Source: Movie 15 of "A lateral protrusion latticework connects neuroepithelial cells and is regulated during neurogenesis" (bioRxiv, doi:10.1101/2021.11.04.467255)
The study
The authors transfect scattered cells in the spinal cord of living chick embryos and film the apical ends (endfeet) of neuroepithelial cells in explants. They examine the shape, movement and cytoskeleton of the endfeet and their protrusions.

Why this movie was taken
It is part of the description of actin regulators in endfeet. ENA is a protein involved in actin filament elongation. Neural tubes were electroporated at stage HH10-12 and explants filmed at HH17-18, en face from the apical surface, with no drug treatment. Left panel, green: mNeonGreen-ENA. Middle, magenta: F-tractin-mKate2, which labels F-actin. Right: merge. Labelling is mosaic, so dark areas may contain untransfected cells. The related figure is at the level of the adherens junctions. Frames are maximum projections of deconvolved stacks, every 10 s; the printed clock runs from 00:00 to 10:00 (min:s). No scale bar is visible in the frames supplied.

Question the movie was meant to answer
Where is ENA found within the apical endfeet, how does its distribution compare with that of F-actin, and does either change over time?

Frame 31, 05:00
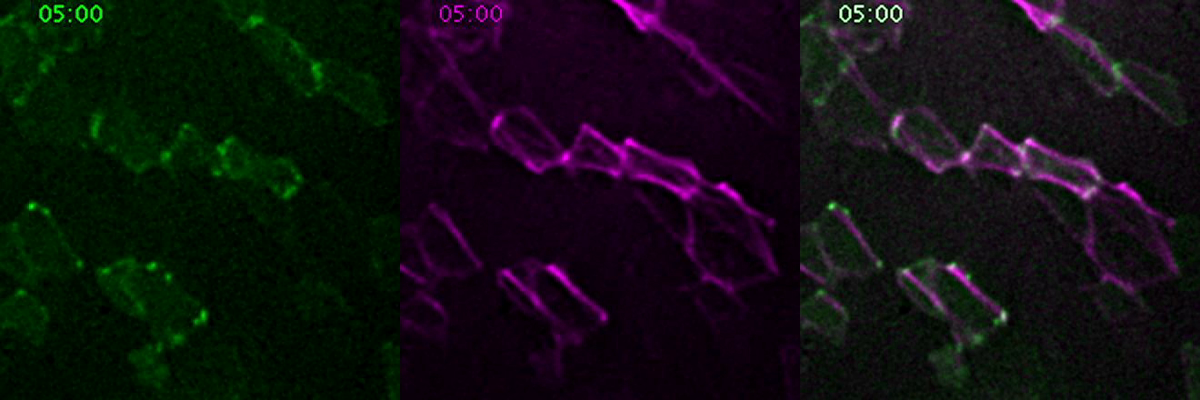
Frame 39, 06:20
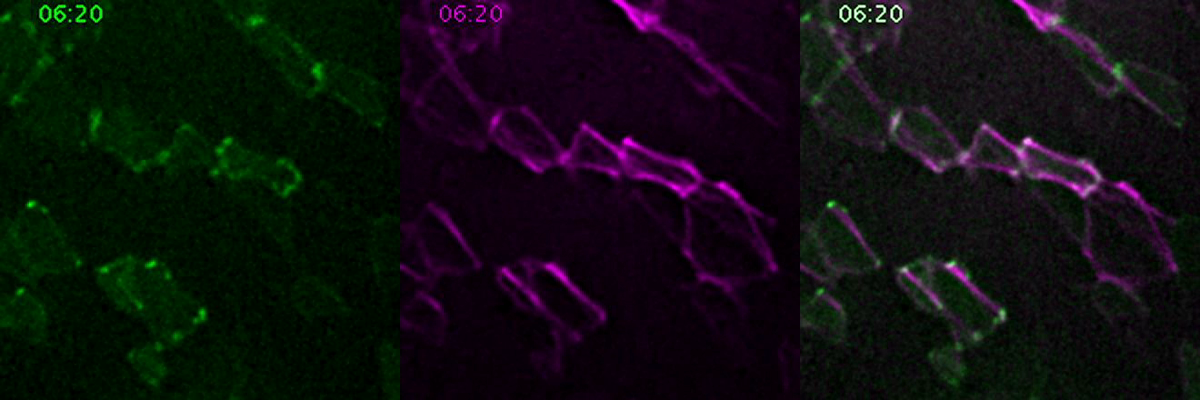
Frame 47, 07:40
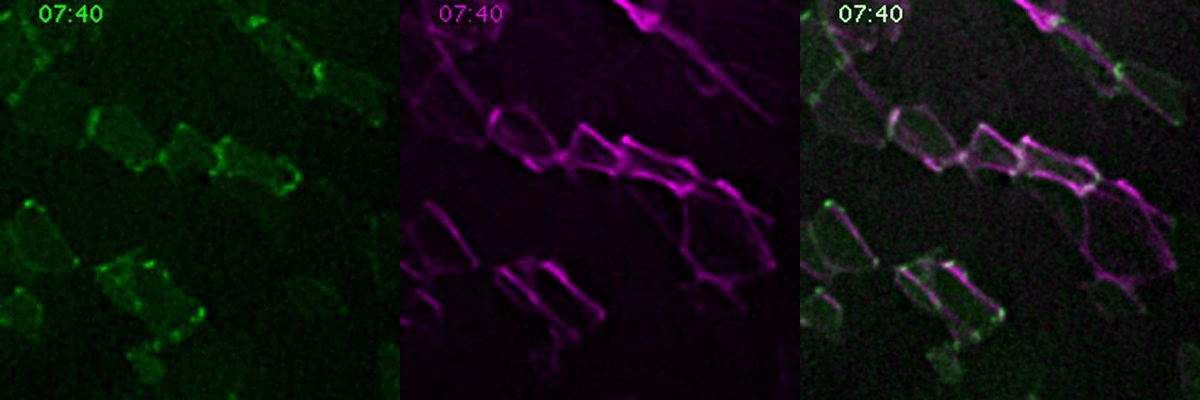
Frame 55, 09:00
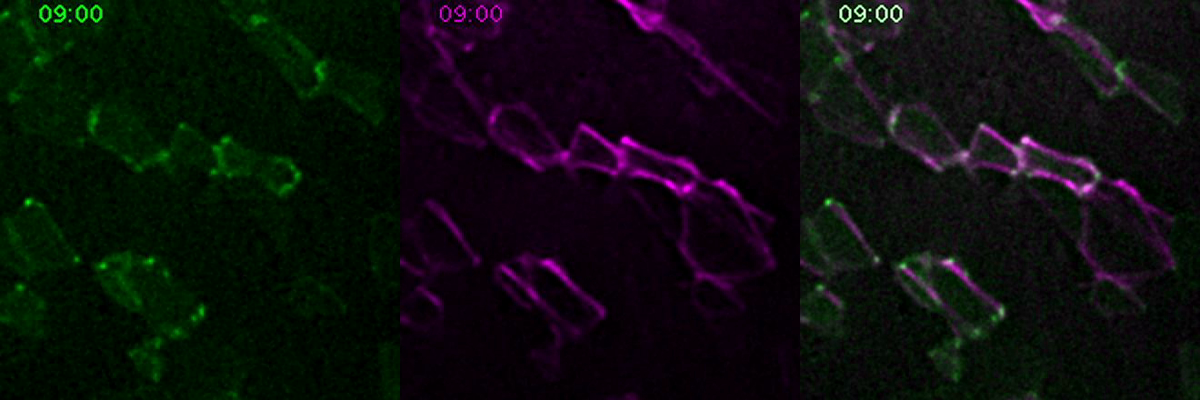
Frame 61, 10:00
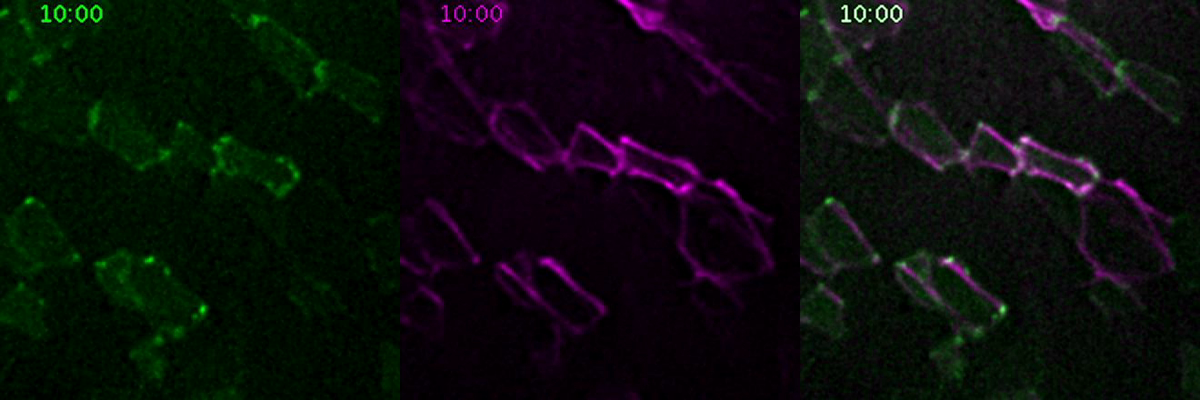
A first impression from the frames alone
The actin corner is reshaped from a compact spot to a V with two dense arms as the attached border moves. At 00:00 F-actin is a compact spot at this corner. From about 05:20 the corner becomes pointed towards the attached border, and by 08:30-09:00 two dense segments flank a less bright tip. This happens while the attached border of the large endfoot steepens and shifts. The notes treat the two events separately. Their shared corner suggests that changing pull along the incoming border reorganises actin in the neighbouring endfoot. The coincidence is visible; the mechanical link is inferred.

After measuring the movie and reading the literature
Actin at one cell corner splits into arms
At one of eleven cell corners examined in a film of the chick neural tube, a single bright patch of actin becomes two patches either side of the corner over ten minutes, first while a neighbour's border swings round, but a second film did not support a general link between the two.

The decisive test, cutting the attached border or reading tension, cannot be done on these films, and the nearest available test gave no consistent support. What remains is a confirmed description of one corner.

That corner belongs to the last endfoot of the central row, where the larger, dimmer endfoot's border attaches. F-actin starts as one patch on the right side of the corner and ends as two, one on each side, with a dim tip between. After drift correction the second peak is intermittent from frame 22 and constant from 42. The left patch rises from 173 to 216 grey levels while reference edges lose 16-36% to bleaching; the tip loses only what bleaching explains. No focus step accompanies it, and blurring late frames to early sharpness does not restore one patch.

The corner does not sharpen steadily: its angle is near 130 degrees from about frame 7, and ENA shows the right arm from the first frame. The change has two stages: a left/right switch near frame 27, and a dim tip mainly after frame 50.

The border swings from 16 to about 2 degrees from vertical, mostly in frames 20-28. The first stage coincides, the border perhaps leading by 10-40 s, but this is one event, chosen afterwards, with p around 0.05 for angle. The second stage occurs with the border almost still. Detrended frame-to-frame fluctuations are not coupled.

Across corners, the spot-to-V change appears at 1 of 11 in this movie and 0 of 8 in Movie 16. General actin redistribution is common: the test corner ranks fourth of 11. It correlates with edge rotation here (rho 0.69, n=11) but not in Movie 16 (rho -0.57, p=0.14, n=8), where some corners rotate without changing and others change without rotating. The measure is partly confounded, since rotating edges enter the corner region.

The best reading is ordinary remodelling of a shared vertex. A pull by the border is untested inference, now put at 12%. Overlap of two cells in the projection remains possible. In fly, high tension goes with more focused corner actin, which would argue against rising pull; in Xenopus, actin spreading from corners to edges is reported. The source paper marks this corner only to show where ENA lies, and the passages read do not discuss the change. Many vertices, a junction marker and a border cut are needed.

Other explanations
(The 12% for border pull lies within the 60% for remodelling.) (a) Independent actin turnover on the endfoot's own edge, coinciding by chance: about 20%. For: corners B and J reorganise more than the test corner (0.315 and 0.423 against 0.237; early-late correlation 0.78 and 0.75 against 0.82, others 0.89-0.98), so actin rearrangement at corners is common; the dim-tip stage (frames 51-61) arises with the border almost still; Movie 16 has change without rotation. Against: the step falls in the border's fastest interval. (b) Overlap of two cells' actin in the maximum projection, separating as the large cell's border slides: about 15%. For: both cells labelled, right arm present in ENA from frame 1. Against: the attached border is dim and the left arm gains signal. (c) Focus, bleaching or saturation alone: about 5%. (d) Reverse cause, actin change moving the border: not excluded; the weak lag favours border first.

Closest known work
Nearest in form: PMC12448316 (opened): Xenopus ectoderm, active Mrtfa spreads F-actin and Tricellulin from tricellular to bicellular junctions; differs: fixed, genetically driven, no moving border. PMC11888364 (opened): Drosophila, corner F-actin is more focused where the tension marker Canoe is high and more dispersed with less myosin; same: corner actin organisation linked to force; differs: static, radial spread; if it applied here, spreading would argue against rising tension. PMC4661603 (opened): VASP at force-bearing junctions in cultured cells. PMC8995095 (opened): published source paper, silent on this. PMC6894751 (abstract only): vertex protein Sidekick. Left as new: only a single live example in chick neuroepithelium, with ENA, of actin going from one to both sides of a corner while a neighbour's border swings.

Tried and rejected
Saturation, bleaching, focus step and whole-field drift as sole causes. Progressive sharpening of the corner: not supported. Frame-to-frame coupling of corner geometry and border angle: none (detrended r -0.22 to 0.27). A general rule that edge rotation goes with actin change: held in Movie 15, failed in Movie 16. First border tracker had outliers at frames 19 and 21; replaced. Peak-count blur test: not discriminating.

